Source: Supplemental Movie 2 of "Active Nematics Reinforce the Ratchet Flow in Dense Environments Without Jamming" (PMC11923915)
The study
The authors culture mouse neural progenitor cells at high density on PDMS substrates patterned with ridges about 20 µm high, roughly twice the height of a cell, which cells can hardly cross. These elongated cells align with their neighbours and crawl back and forth without a fixed head or tail. The authors test how the shape of the confinement affects their collective motion.

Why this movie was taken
It is the fluorescence time-lapse of the splay experiment. Each pattern is a channel with straight walls that is wide at one end and narrows to a gate at the other, with a circular reservoir attached at each end. The walls are not drawn in the frames. Cell nuclei carry H2B-mCherry, shown here in false-colour blue to white; average brightness is used as a measure of cell number. Cells can divide during filming. The printed clock runs from 0.0 to 27.9 hours; images were taken every 6 min. Scale bar 100 µm.

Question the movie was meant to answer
How do the cells move and distribute themselves over time within the splay-shaped channels and their reservoirs?

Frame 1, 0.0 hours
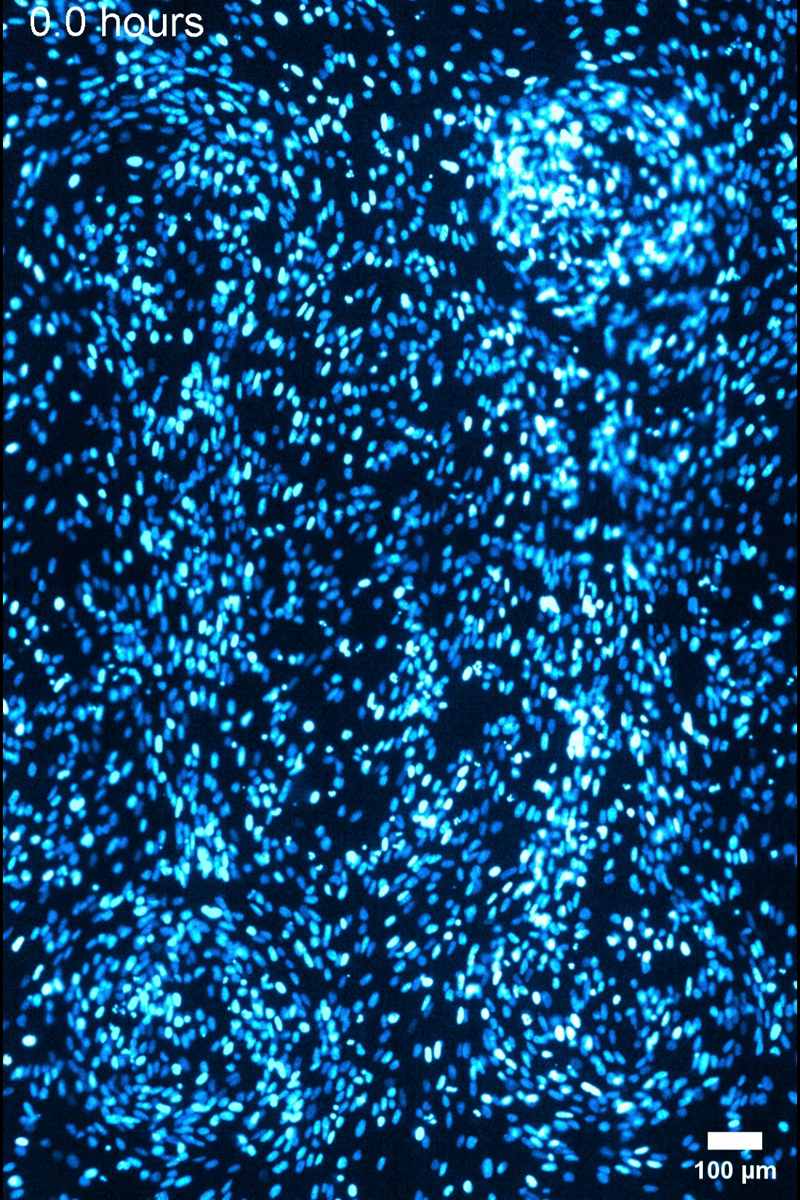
Neural progenitors form an active nematic here: each elongated cell crawls back and forth along its own axis with no fixed front, and crowding lines it up with its neighbours. A uniformly aligned sheet should therefore have no preferred direction. In a tapering channel, cells following the two walls must fan out toward the wide end (splay). Theory for active nematics predicts that such gradients in orientation can leave a net force, so the experiment asks whether geometry alone can bias back-and-forth movers toward one reservoir. H2B-mCherry marks chromatin, so it reports nuclear position, approximate cell axis and, through mean brightness, cell number, but not the cell bodies.

The cells already populate both neighbouring patterns and the ground between them. Thin nucleus-free lines trace the ridges, and the tapers face opposite ways: the first pattern narrows to a gate about 25 to 30 µm wide at its upper reservoir, the neighbouring one at its lower reservoir. Oval nuclei in the channels point mostly lengthwise, and many around the reservoirs follow the rim, consistent with wall-guided alignment. In the close-up, lengthwise nuclei crowd just before the neighbouring pattern's gate, as expected where converging walls squeeze them.

Both narrow-end reservoirs start fuller, roughly 1.6 and 1.25 times as bright as their wide-end partners, so later brightness must be judged against this unequal start. Small bright fragments are probably dying cells. A single frame cannot reveal any net flow.

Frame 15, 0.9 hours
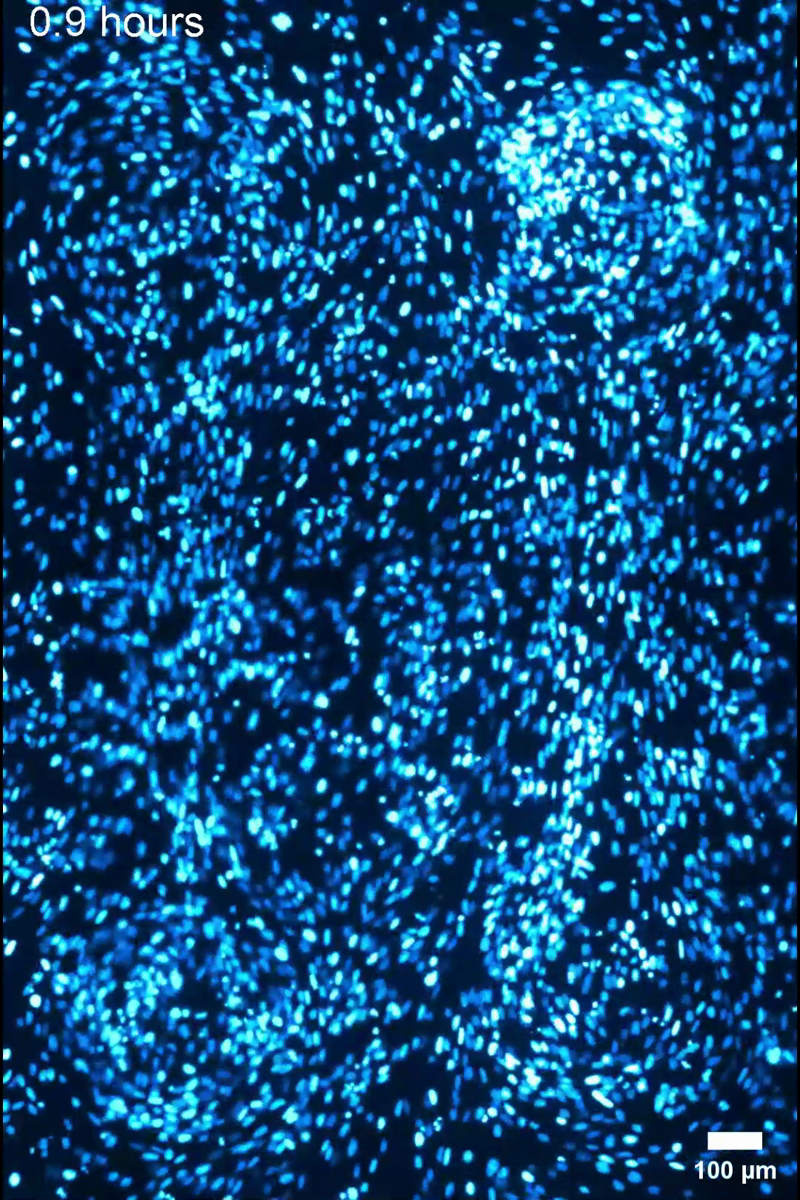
The progenitors rearrange locally, and no net transfer between reservoirs is evident yet, as expected when back-and-forth crawling moves each cell only a short way in under an hour. In the wide half of the first pattern's channel, a dense file of lengthwise nuclei lines up along one wall and continues into the curve of the wide-end reservoir, as expected when elongated cells take their direction from the ridge. The file should not be read as an advance into that reservoir: nuclei in this half of the channel drift on average about 10 µm/h the other way, toward the gate. The hazy patches beside the upper part of the channel, many of them on the open ground outside the ridges, give way to more evenly spread nuclei, although sharper focus contributes there.

The fuller reservoir stays the most crowded, with nuclei packed along part of its rim, consistent with the ridge holding and guiding them. Its earlier haze has resolved into separate nuclei, so defocus explains at least part of the glow. That focus change, with slight blurring in the neighbouring pattern, makes small brightness differences unreliable for counting cells.

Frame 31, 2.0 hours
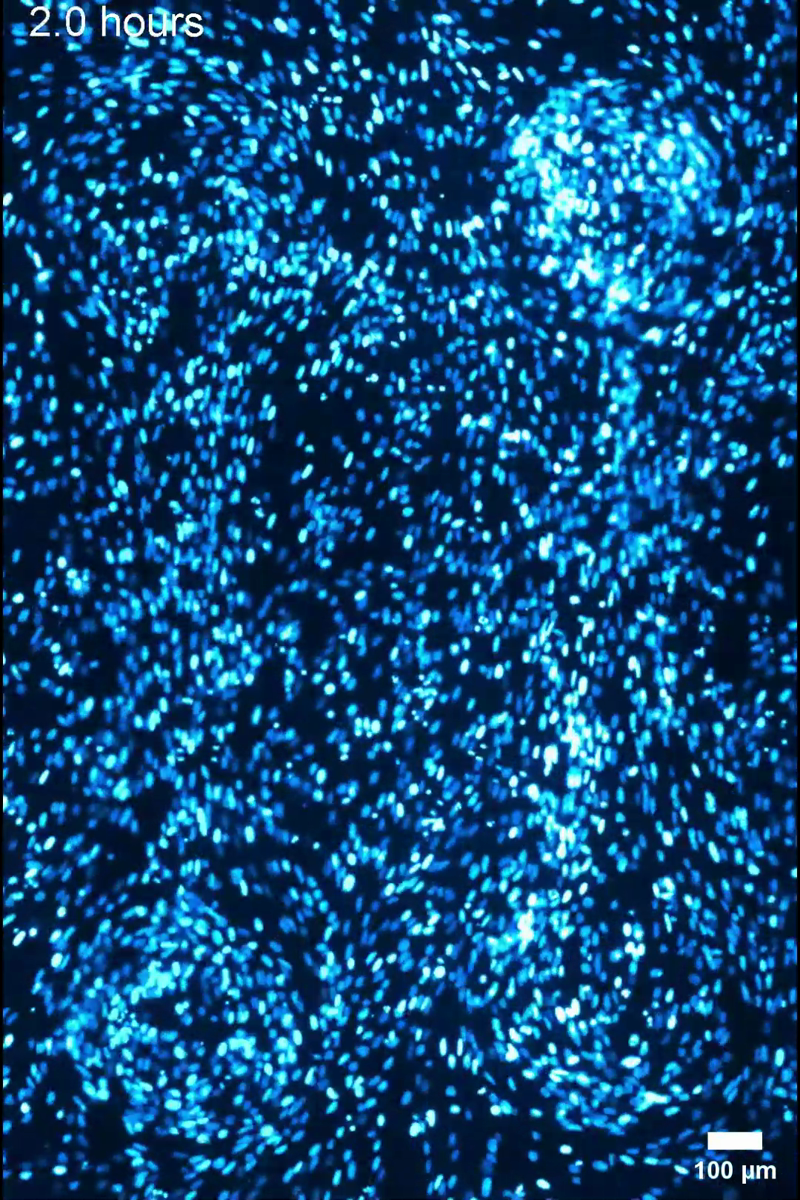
The progenitors begin to trade through the first pattern's gate. In the fuller upper reservoir, the densest cells, earlier gathered along part of the rim, extend step by step toward the gate from about 1.6 hours and now taper into a narrow file of lengthwise nuclei, because the walls squeeze neighbours into parallel there. The traffic in the neck runs mainly outward at this stage: nuclei close to the gate move away from the reservoir at about 22 µm/h on average, and single cells descend the neck at roughly 110 µm/h. Crowded cells leaving along their shared axis would look like this, but an hour of outflow does not make a lasting trend.

Farther down, nuclei in the wide half of this channel drift the opposite way, toward the gate, and the dense file along its wall has loosened.

In the neighbouring pattern, ragged clusters in and around the channel have become mostly lengthwise nuclei, and those nearest its gate move toward the lower reservoir. Local alignment and wall guidance probably explain this, with sharper focus helping. Division is unlikely to drive such rearrangement within about an hour.

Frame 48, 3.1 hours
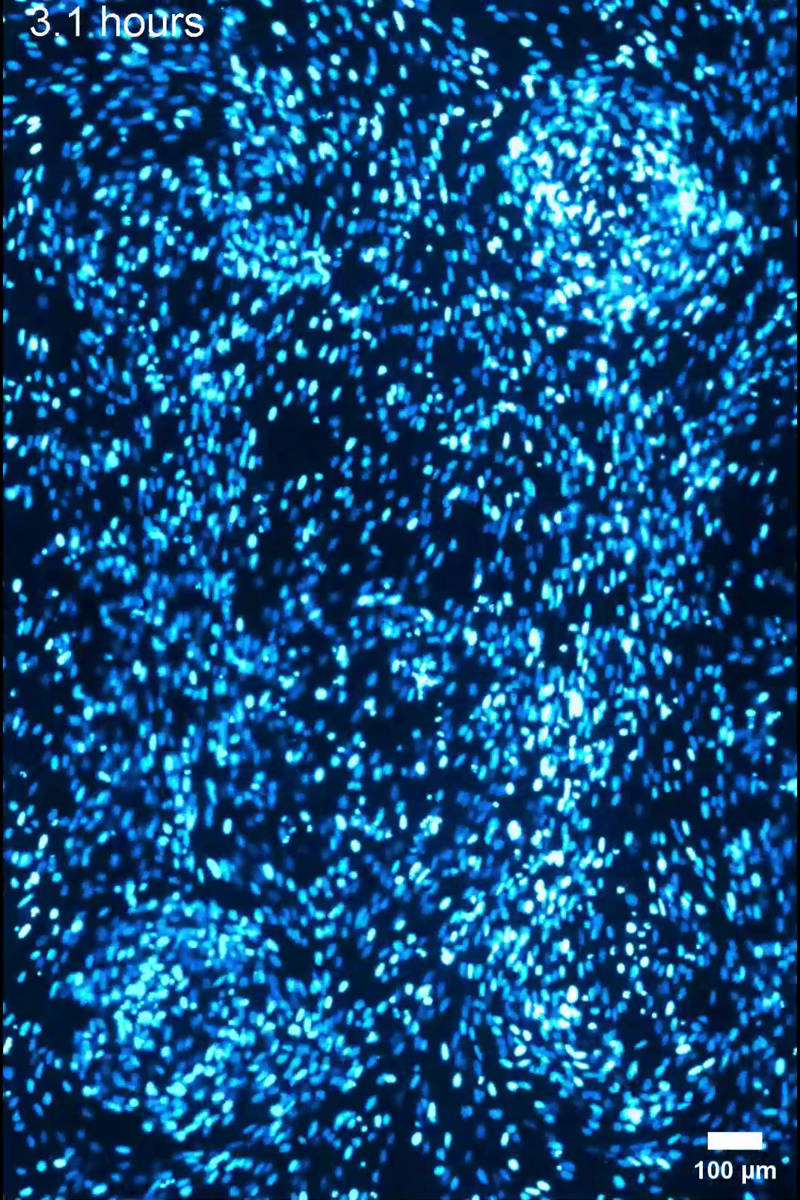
The progenitors now move toward both gates. In the first pattern's neck the earlier outflow reverses: nuclei close to the gate move toward the crowded reservoir at about 27 µm/h on average, and the file left by the outflow thins and disperses. Reversal within an hour is what back-and-forth movers should do in a passage only a cell or two wide. Inside that reservoir, the dense patches along the rim spread into a more uniform, still crowded disc, as expected if confined cells crawl down their own density differences.

In the neighbouring channel, lengthwise nuclei run down the narrowing part toward the gate at about 29 µm/h on average. The lower reservoir beyond it packs more evenly across its centre and has brightened by roughly a tenth since the start, slightly more than its wide-end partner. Arrivals may contribute, but inward redistribution and division cannot be excluded.

Between the patterns, cells leave larger bare gaps, and a small cluster of compact, very bright nuclei and fragments gathers and persists, probably clumping with some dying cells. Net flow between reservoirs remains unproven.

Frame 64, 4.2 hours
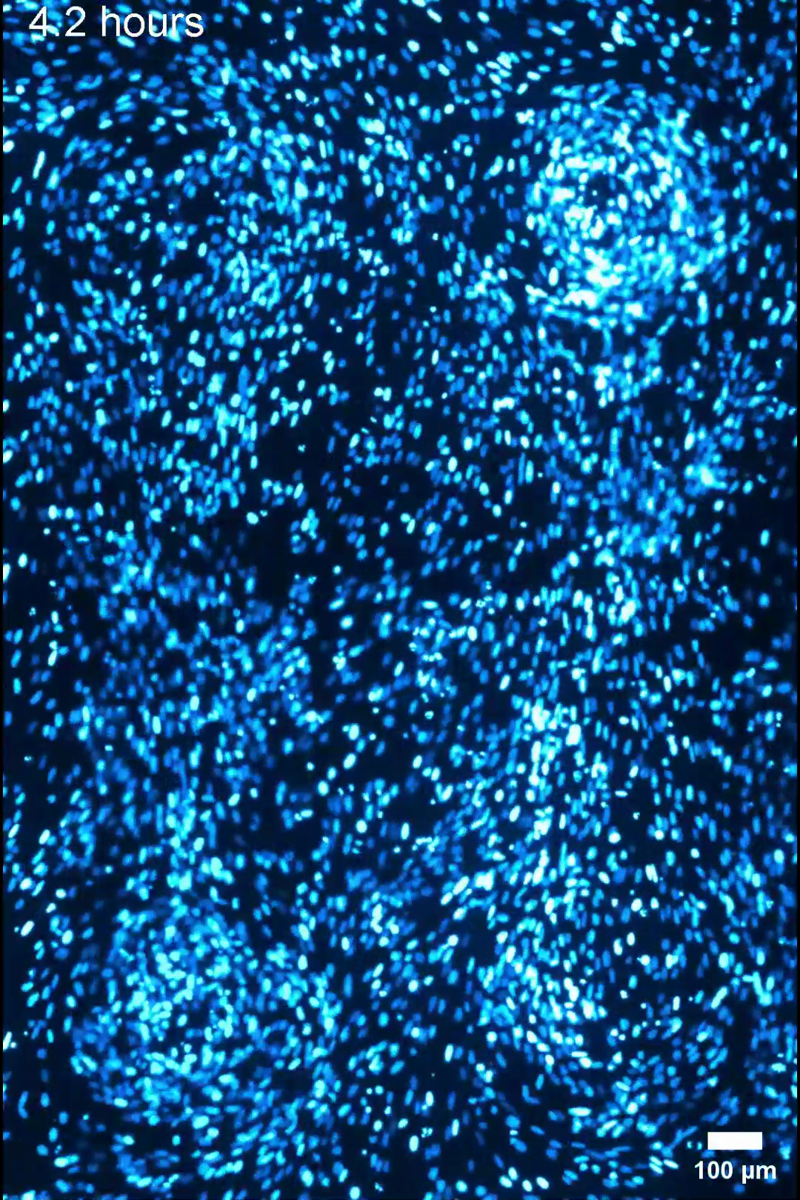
The progenitors pile up just before the neighbouring pattern's gate. Files of lengthwise nuclei keep running down the narrowing channel and collect in its last 150 µm or so, where brightness rises by about 40 percent between 2.0 and 4.2 hours while the middle of the channel thins. Converging walls would slow and crowd aligned cells in this way, so the gate here acts partly as a bottleneck.

In the first pattern, cells past the gate settle into a rounder, sharper-edged disc. Many outer nuclei lie along the rim, as expected when a ridge turns elongated cells parallel to itself, and the disc is brightest on its gate side. A thin column of nuclei persists in the neck, with sparse ground beyond the walls. Near the wide end, the densest lengthwise nuclei lie along the outer face of one channel wall, on open ground, so their outward tilt says little about splay inside. The wide-end reservoir remains unevenly filled, denser along one side.

Between the patterns, the bright cluster breaks up, so it was not a stable aggregate; remaining fragments probably include dying cells. No sustained net transfer is evident.

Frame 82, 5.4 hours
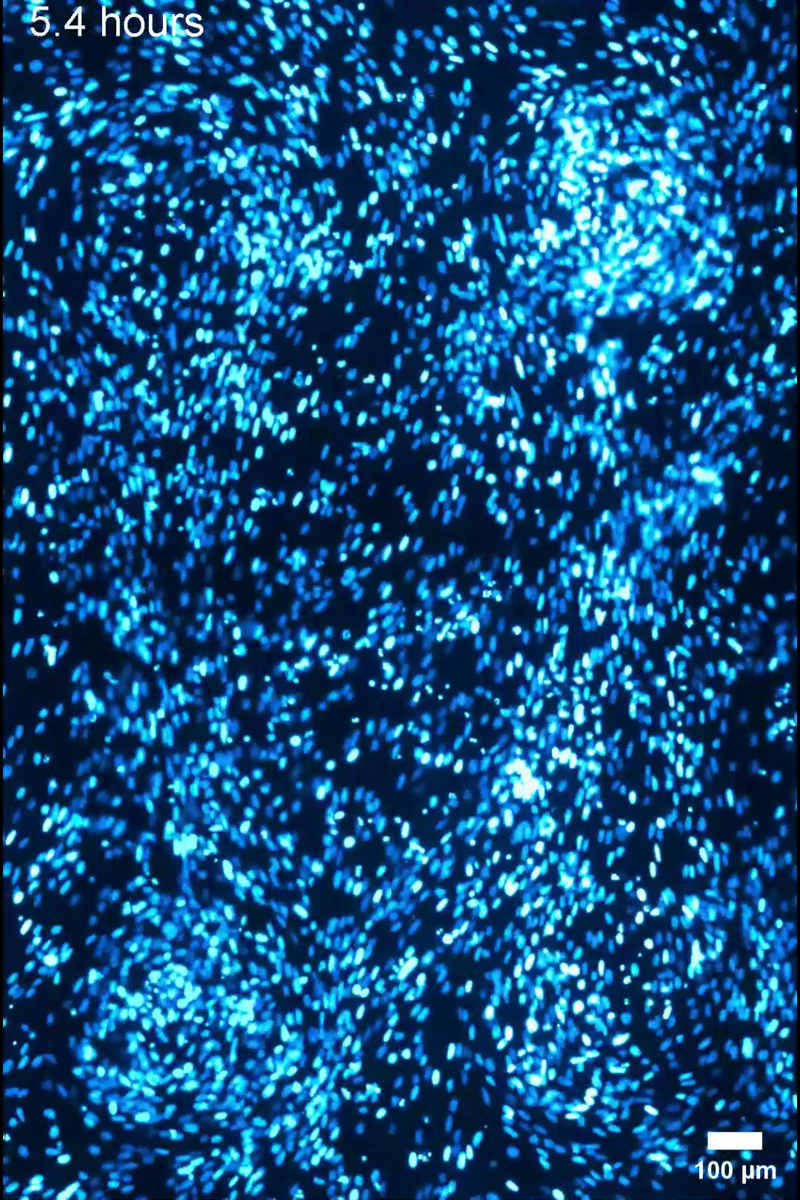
The progenitors are held to a file only a few nuclei wide in the neck below the fuller upper reservoir, as the ridges require, and the file stays in place throughout, flanked by sparse ground. Inside the reservoir, the nuclei fill the centre more completely and the rim order becomes less clear, so wall guidance competes with crowding.

In the neighbouring pattern, the bunch before the gate persists while its leading file shortens, breaks up and partly re-forms, as expected if back-and-forth movers cross a tight passage intermittently. In both patterns the more crowded reservoir lies past the gate. That hints at accumulation there, but the unequal start leaves it unproven, and the brightness contrast between narrow and wide ends has not grown since the first hour.

Outside the first channel, cells on open ground gather into an oblique band against the outer face of one wall, and a compact bright cluster forms beyond the opposite wall, probably by local clumping. These groups are not channel traffic; they show that such cells clump and realign without any taper confining them.

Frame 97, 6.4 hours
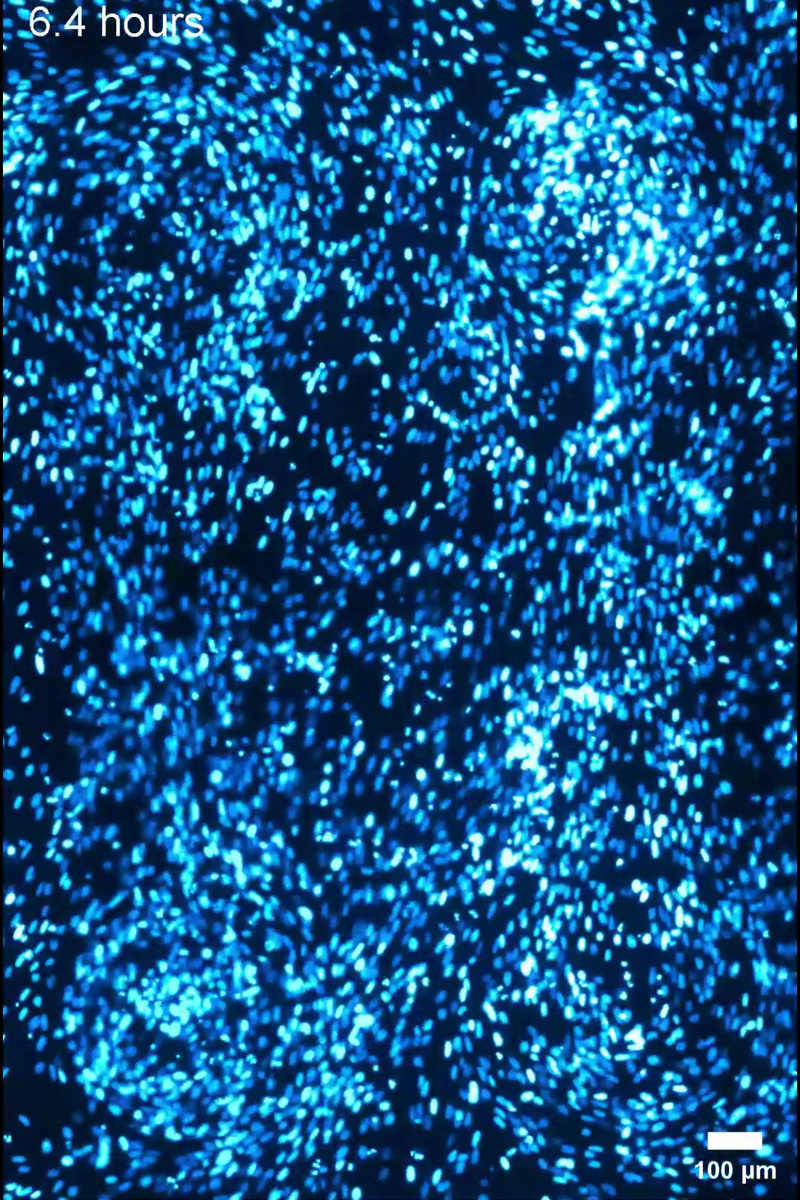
The progenitors move through the two gates in opposite senses. In the first pattern, cells in the crowded reservoir gather toward the gate from about 6.0 hours and by 6.4 hours taper into a brighter, nearly continuous file in the neck. Nuclei there move outward on average, about 16 µm/h away from the reservoir, so the taper looks more like cells leaving than queuing to enter. In the middle of the channel below, nuclei drift the other way, toward the gate, and the two streams thicken the population between.

In the neighbouring pattern, nuclei close to the gate move toward the lower reservoir at about 21 µm/h. The neck looks less sharply edged because nuclei have also gathered on the ground beside the ridges. Its reservoir stays crowded with a persistent central clump.

Outside the first channel, the oblique band disperses into mostly lengthwise nuclei, and the compact cluster beyond the other wall stretches and loosens by about 5.7 hours, then gathers again, so attachments there look transient. The first pattern's wide-end reservoir remains much sparser, with nuclei curving along part of its rim; no sustained net transfer is evident.

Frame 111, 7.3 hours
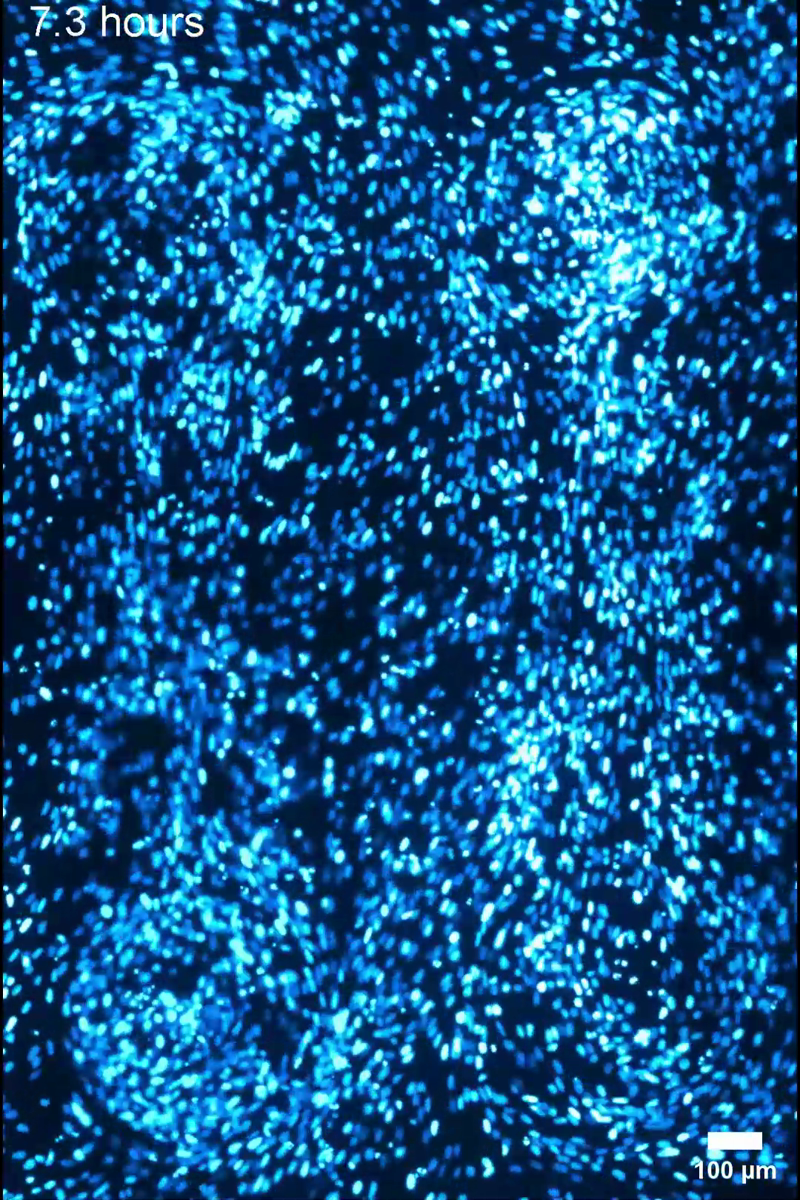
The progenitors start to leave the neighbouring pattern's lower reservoir through its gate. A slim file of lengthwise nuclei reappears in the neck from about 6.7 hours, and its cells now move outward, away from the reservoir, at about 19 µm/h on average, reversing the inflow seen up to 6.4 hours. Just inside, the nuclei tilt outward to either side, probably because cells there are freed from the walls that hold them parallel in the neck. The reservoir's central clump meanwhile loosens and its cells spread more evenly, so that crowding was not a fixed aggregate. Nuclei in the wide half of the same channel run the other way, toward the gate, at about 26 µm/h, so cells converge on the middle.

In the first pattern, cells stream out of the wide end: nuclei drift toward the gate at about 20 µm/h through the lower two thirds of the channel, and the wide-end reservoir has dimmed by several percent since 5.4 hours while the channel fills. Division cannot empty a reservoir, so departure is the likelier cause. The cluster outside the wall disperses. The wide-to-narrow contrast is only beginning to shift.

